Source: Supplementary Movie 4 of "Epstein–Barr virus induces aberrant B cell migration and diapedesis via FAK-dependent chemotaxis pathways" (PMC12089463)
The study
The authors use cultured human B cells and a mouse infection model to ask how EBV infection affects B cell movement and passage across endothelial layers, and which signals are involved.

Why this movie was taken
It is one of a set comparing differently treated B cells (EBV-infected, resting, or stimulated) in a 3D collagen matrix. Here, uninfected human peripheral blood CD19+ B cells were stimulated with CD40L and IL-4, without the chemokine CXCL12, and embedded in bovine collagen I (1.5 mg/ml; about 3x10E5 cells/ml) at 37 °C. Single greyscale view, apparently transmitted light; no fluorescent marker is described. Images were taken on a confocal microscope every minute over 15 min (15 frames). No printed clock or scale bar; scale not given.

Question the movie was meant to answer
Do B cells stimulated with CD40L and IL-4 alone change position in collagen over this period, and if so, how many, how far and along what kind of path?

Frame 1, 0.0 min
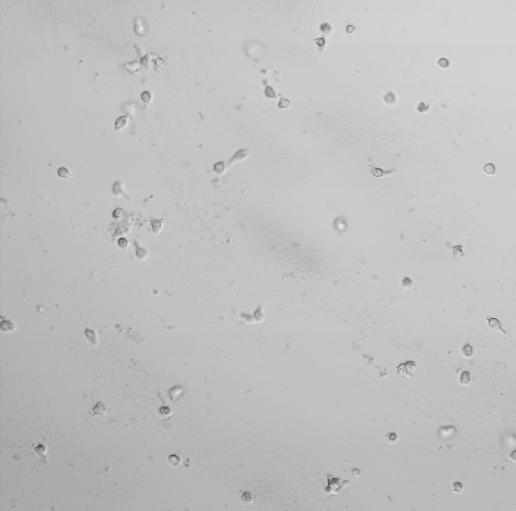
These are human blood B cells suspended in a collagen I mesh, given two signals that a helper T cell would normally deliver. CD40L engages CD40 and IL-4 its own receptor; in other work the pair drives B cells to enlarge, enter the cell cycle and change their adhesion molecules and cytoskeleton. To travel through such a gel, lymphocytes generally move in an amoeboid way: actin pushes out a front, myosin II squeezes the rear into a trailing uropod, and the nucleus is forced through pores in the mesh. CXCL12, which would promote this polarity through CXCR4, has not been added, so the experiment asks whether activation alone is enough to make the cells move.

The population starts out mixed. Many cells are round and compact, as unpolarised lymphocytes are, but a substantial minority have already broken symmetry: several taper into a tail, one is stretched into a club beside a round neighbour, and others bear short spiky protrusions. Those cells have probably polarised, although a cell held by fibres or probing in place could look the same. Most sit singly at different depths, with a few loose groups, one around granular material that may be cell remains. A single frame cannot show which cells travel.

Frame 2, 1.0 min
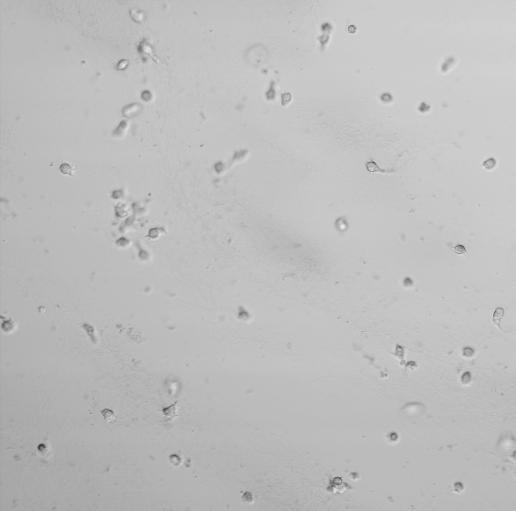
Some of these activated B cells deform and shift position quickly, without added CXCL12. Two tailed cells on the far side of the field show it best: each body advances by roughly half to one cell diameter while its thin tail stays near its earlier position. That makes the tail a trailing rear and supports the earlier guess that these cells had polarised. Probably actin drives the front forward while myosin II has yet to pull in the rear, which may still be held by fibres.

Other cells remodel. A round cell becomes elongated, a spiky one compacts into an oval, and a broad ruffled body gives way to two, probably cells that had overlapped, one now stretched. Many compact cells barely move, as do nearby granular remains, so gel drift cannot explain the displacements. Cells changing sharpness may be moving in depth, and some blurred ones cannot be matched. One minute cannot show whether this movement persists.

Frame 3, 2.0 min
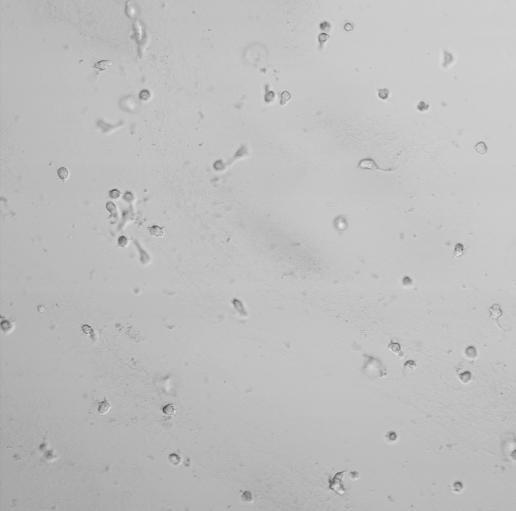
Movement persists into a second minute in at least one polarised B cell. The long-tailed cell advances about another half cell diameter the same way while its tail tip stays almost in place, so protrusion is still outrunning rear retraction. The other tailed cell gains little and its body becomes ruffled, as if probing without a dominant front.

More cells join in. One compact oval cell shifts more than a cell diameter and now has pointed processes, and a neighbouring club-shaped cell advances with a forked front and a tail behind. Such forking suggests two protrusions competing for different pores, with myosin II probably pulling in the loser later. One far-side cell also shifts about a diameter yet looks round, so shape in a single frame is a poor guide to movement.

Two spiky or angular cells round up almost in place, showing that polarity is reversible. Many compact cells remain put, so the response is uneven.

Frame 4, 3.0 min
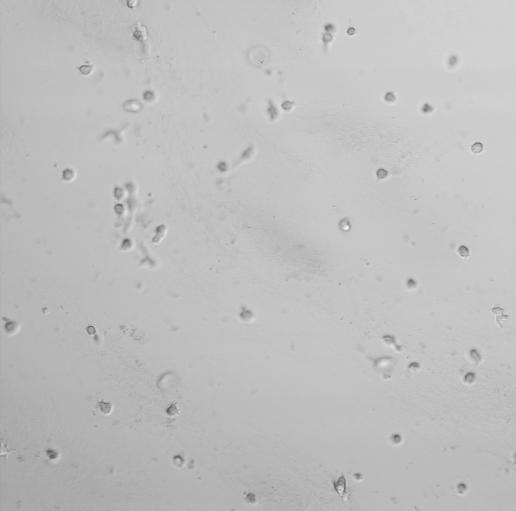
Polarity in these B cells is proving short-lived. The long-tailed cell that had advanced for two minutes loses its tail and rounds up, its body now lying back toward where the tail was. The front has probably collapsed as myosin II contracted the whole cell, with the anchored rear pulling the body back. My earlier picture of a front steadily outrunning its rear therefore held only briefly, and much of that advance was reversible extension.

Other cells still travel. A wedge-shaped cell shifts about one and a half diameters, and a tailed cell beside an oval neighbour moves about one diameter away from its former tail, as a trailing rear predicts. A club-shaped cell near the loose group splits its front into two prongs with little advance, probably testing competing pores.

Compact cells and remains shift together by about a third of a diameter, so the sample or stage has drifted and smaller displacements do not count as migration.

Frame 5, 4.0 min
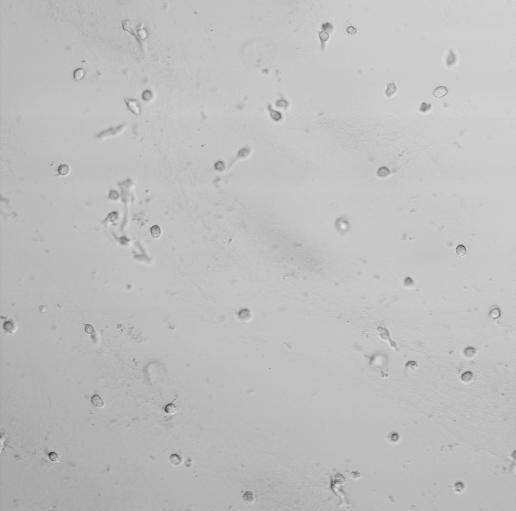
The B cells mostly spend this minute changing polarity rather than covering ground. The Y-shaped cell above the loose group settles into a single straight rod, as expected if one protrusion wins and myosin II draws in the other. Near the loose group, the other pronged cell still has a side arm, so its competition is unresolved.

Within the group, two cells that were round sprout pointed processes, and a stretched cell now shows a broad end with a long, thin tail. Others go the opposite way: an elongated cell beside the group and a spiky far-side cell both round up. Rounding therefore looks like a phase cells enter and leave, not a sign of unresponsiveness.

After allowing for drift, the cell that left its oval neighbour's side last minute changes from ruffled to teardrop-shaped and its body moves roughly two-thirds of a diameter further the same way, away from its new tail. In contrast, a clearly tailed cell beside a round neighbour gains almost nothing, perhaps because it is anchored or stalled. The round far-side cell that had been travelling is gone from its place, and a sharp oval appears about five diameters further along roughly the same line. That is too far in a minute for a sure match, so one cell may have left the focal depth as another entered it.

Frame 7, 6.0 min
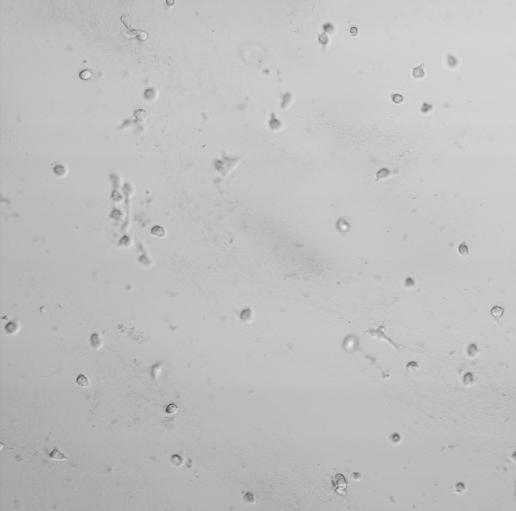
Some activated B cells now turn shape change into real travel. A compact cell below the granular remains moves about one diameter in each of these two minutes, in nearly the same direction, while the remains barely shift. It shows no long tail, so its rear probably retracts as fast as its front extends. This softens my view that polarity is short-lived: some cells hold a direction. An oval far-side cell apparently covers about two diameters in the first minute, then slows and turns spiky, while a defocused cell moves more than two diameters over the interval.

The rod-shaped cell instead loses ground. Its body gathers by 5 min at the end where its tail had been, close to where the cell lay at the start, so its extension recoiled and gave no net advance; it then meets a ruffled neighbour. The stalled tailed cell does much the same a minute later: its body withdraws toward its round neighbour and spreads into an angular sheet. In both, the front probably lost grip while the rear stayed attached. The long-tailed cell in the loose group hardly moves, so elongation alone is not migration.

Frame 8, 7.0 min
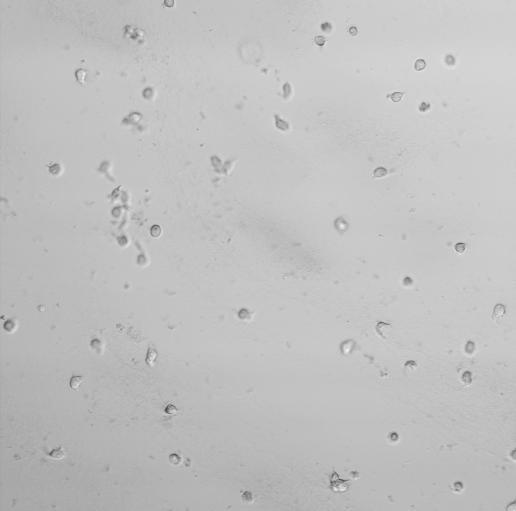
Rear retraction dominates this minute in several of the activated B cells. The branched cell with a long tail beside the pale round cell draws that tail in completely and becomes a small crescent where its forked front was. Its front probably held while myosin II pulled in the rear, completing a step. The rod-shaped cell's thin extension also disappears, leaving a compact, lumpy pair with its ruffled neighbour.

In the loose group, neighbours behave oppositely. One cell pulls away by about a diameter, its short tail still pointing back at the group. The long-tailed cell instead shortens toward its tail, so this looks like backward recoil. The angular sheet also narrows, leaving two separate bodies.

Near the granular remains, an elongated cell advances just over a diameter and sharpens, perhaps also changing depth. Two far-side cells swap states: one rounds up while another sprouts points at both ends. Many compact cells shift only with the slight drift.

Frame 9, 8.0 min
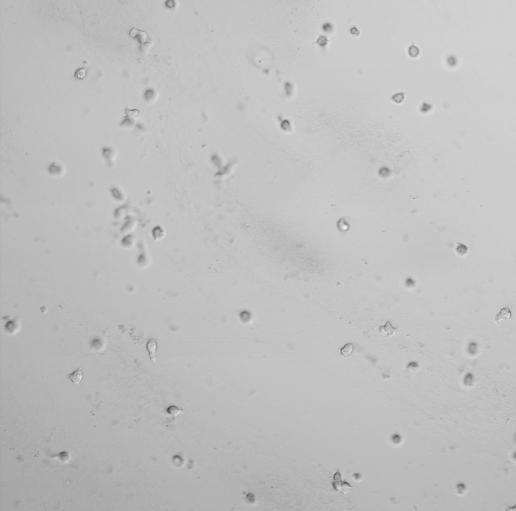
Some of these activated B cells now keep their direction from one minute to the next. The cell that left the loose group travels about one more diameter the same way, its tail still pointing back, so this is sustained migration rather than a recoil. A compact far-side cell shifts about one and a half diameters with only a small point at its leading side, again showing that fast travel needs no long tail. Near the sparse granular patch, a spindle-shaped cell gathers its body ahead of a thinning tail, gaining roughly half a diameter.

Other cells lose polarity. The crescent left after last minute's rear retraction spreads into a many-pointed star almost in place: its step is not followed by another, probably because several actin protrusions compete with no dominant front. The cell pointed at both ends becomes smoother, while the compact round cell beside the group turns ruffled where it sits. Some cells sharpen and others blur, so depth changes or focus drift could hide or mimic movement.

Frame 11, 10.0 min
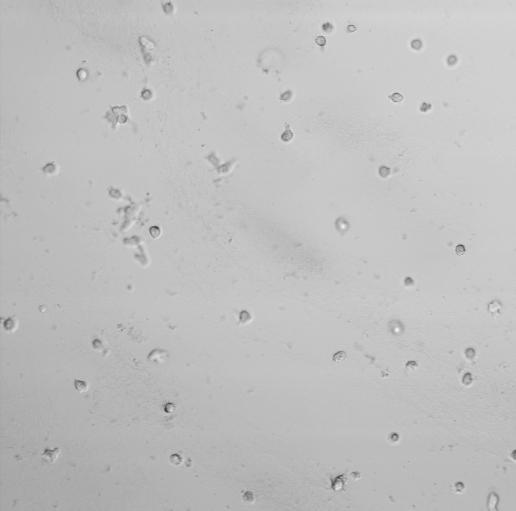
One activated B cell keeps its direction long enough to reach other cells. The cell that left the loose group travels well over a diameter in each minute, its tail still trailing at 9 min. By 10 min it has joined the ruffled cells ahead in a lobed cluster where its outline is lost, so this could be adhesion or simple overlap in depth. An elongated cell also enters at the field edge and continues inward.

Elsewhere, direction is less secure. The star-shaped cell resolves into a compact body with one thin process, probably because one front won, then rounds and defocuses with little net gain. The spindle near the granular patch bends and broadens back toward its former tail, so the half-diameter advance I described was at least partly reversible. Another cell had crept about one and a half diameters from its starting place by 8 min, leaving a thin process behind; it now slides about one diameter back along that process. Its rear probably stayed anchored and pulled the body back when the front let go. Many compact cells still hold position.

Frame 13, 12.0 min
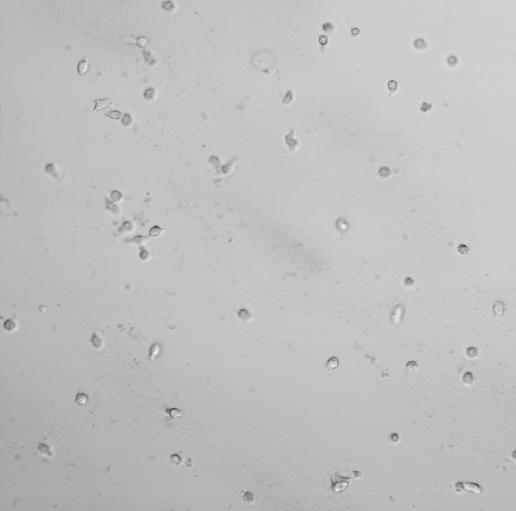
Contacts between these activated B cells are proving brief. The lobed cluster that the migrating cell joined breaks up into three distinct bodies, one angular, one spindle-shaped and one round, so the meeting was transient contact or overlap in depth, not firm adhesion. I can no longer tell which body is the migrant. Meanwhile, the elongated cell that entered at the field edge turns and travels about two diameters, ending against or overlapping a compact cell.

Two cells move in steps. The compact cell that held one direction at 4 to 6 min, and has since lingered, moves about a diameter roughly back the way it came by 11 min with a point trailing behind, then rounds up without recoiling. The front probably kept its grip while myosin II drew in the rear. Its direction therefore lasted only a few minutes, and this new step reduces its net gain. A far-side oval cell also shifts about a diameter, mostly in the first minute, then rounds.

In the loose group, one elongated cell gathers into a round body with a thin process reaching its neighbour, and a compact cell sprouts points. Many other compact cells stay put.

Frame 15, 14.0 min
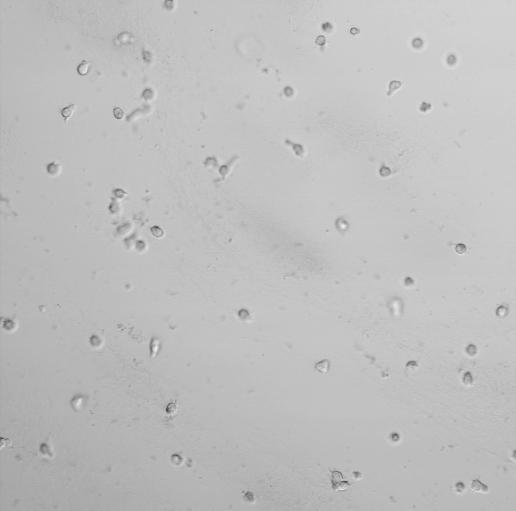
One activated B cell migrates persistently as some contacts between cells break up. The angular cell from the dispersed trio travels about one and a half diameters in each minute, away from its former neighbours, with a point trailing at 13 min. The round member does the opposite of rounding up: it stretches into a rod toward another compact cell, while the spindle compacts in place. The edge-entering cell also separates from its compact partner, supporting transient contact, but bodies in the loose group still touch or overlap.

Near the field's far margin, a cell with a thin process shifts over a diameter toward it while blurring, so that process may have led, although bodies overlap there. The cell that left its oval neighbour's side at 3 min pulls its body most of a diameter from a persistent tail, mainly in the first minute. It now lies nearly five diameters from where it began, having kept one general direction through slow and fast minutes with its rear usually lagging.

By the end of recording, many compact cells still hold position. CD40L and IL-4 are therefore compatible with movement without added CXCL12, but in a subset of cells, as intermittent steps or short runs with no obvious shared direction.

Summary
Lymphocytes cross a fibre mesh by pushing out an actin-rich front, contracting with myosin II and retracting the rear. No marker here shows these molecules, so their roles are inferred from cell shape. The B cells were already mixed at 0 min, some round and others tailed or spiky. By 1–2 min several tailed cells advanced, but at 3 min one rounded up and recoiled to its starting place. From 4 min, cells moved in and out of rounded, branched and tailed states. A forked cell settled on one axis at 4 min, yet by 5 min its body had gathered back at its former rear. Between 6 and 10 min some held a direction, including a cell that left the loose group and joined a cluster. At 7 and 11 min others completed a step by drawing in the rear. The cluster separated by 12 min, and an angular cell from it kept travelling to 14 min. One tailed cell kept a general direction through the whole recording. Many compact cells held position throughout.

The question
Largely answered for this field. Some B cells given CD40L and IL-4 without added CXCL12 do change position. Of about 40 visible cells, roughly ten tracks ended more than one diameter from where they began, and eight or nine of these ended two to five diameters away; a few tracks may be parts of the same cell. Movers often gained less than half a diameter per minute, with bursts of one to two. Paths ranged from fairly straight (the tailed cell ended nearly five diameters away after a path of about six) to reversing (a compact cell covered about eight and ended under two away). There was no obvious shared direction, and at 3 min drift of a third of a diameter hides small shifts. In the study's resting-cell movie nearly all cells stay round and in place: by the same rough automatic tracking 5 of 42 strayed over one diameter, against 18 of 35 here, where merging cells inflate the count. This favours an effect of stimulation, but it compares single fields, and scale, depth and some identities are unknown.

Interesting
1. Several cells extend and then recoil: the long-tailed cell by 3 min, the rod by 5 min, the cell beside a round neighbour by 6 min, and another that crept away until 8 min and returned by 14 min. Their rears may be anchored, so contraction restores position instead of translocating the cell. Confidence is moderate, since some bodies overlap. Imaging actin, myosin and collagen fibres, with myosin or ROCK inhibition, would test this. In dendritic cells, local actomyosin contraction retracts competing protrusions (PMC7265309).

2. Rounding seems to be a pause for some cells, whereas other compact cells never visibly move. One wedge-shaped cell ran over three diameters between 1 and 4 min, then stayed within about half a diameter for ten minutes. The pool may contain distinct states, such as naive and memory cells, different activation levels or dying cells. I am fairly sure of the unevenness and unsure of its cause. Hours of 3D tracking with viability, CD27 and activation markers would separate these.

3. Contacts formed and broke within minutes: the cluster seen at 10 min had dispersed by 12 min, and the edge-entering cell left its partner by 13 min. Adhesion may be weak enough to permit scanning of neighbours. Confidence is low, because overlap in depth looks the same. Fast z-stacks with membrane dyes, with and without LFA-1 blockade, would tell.

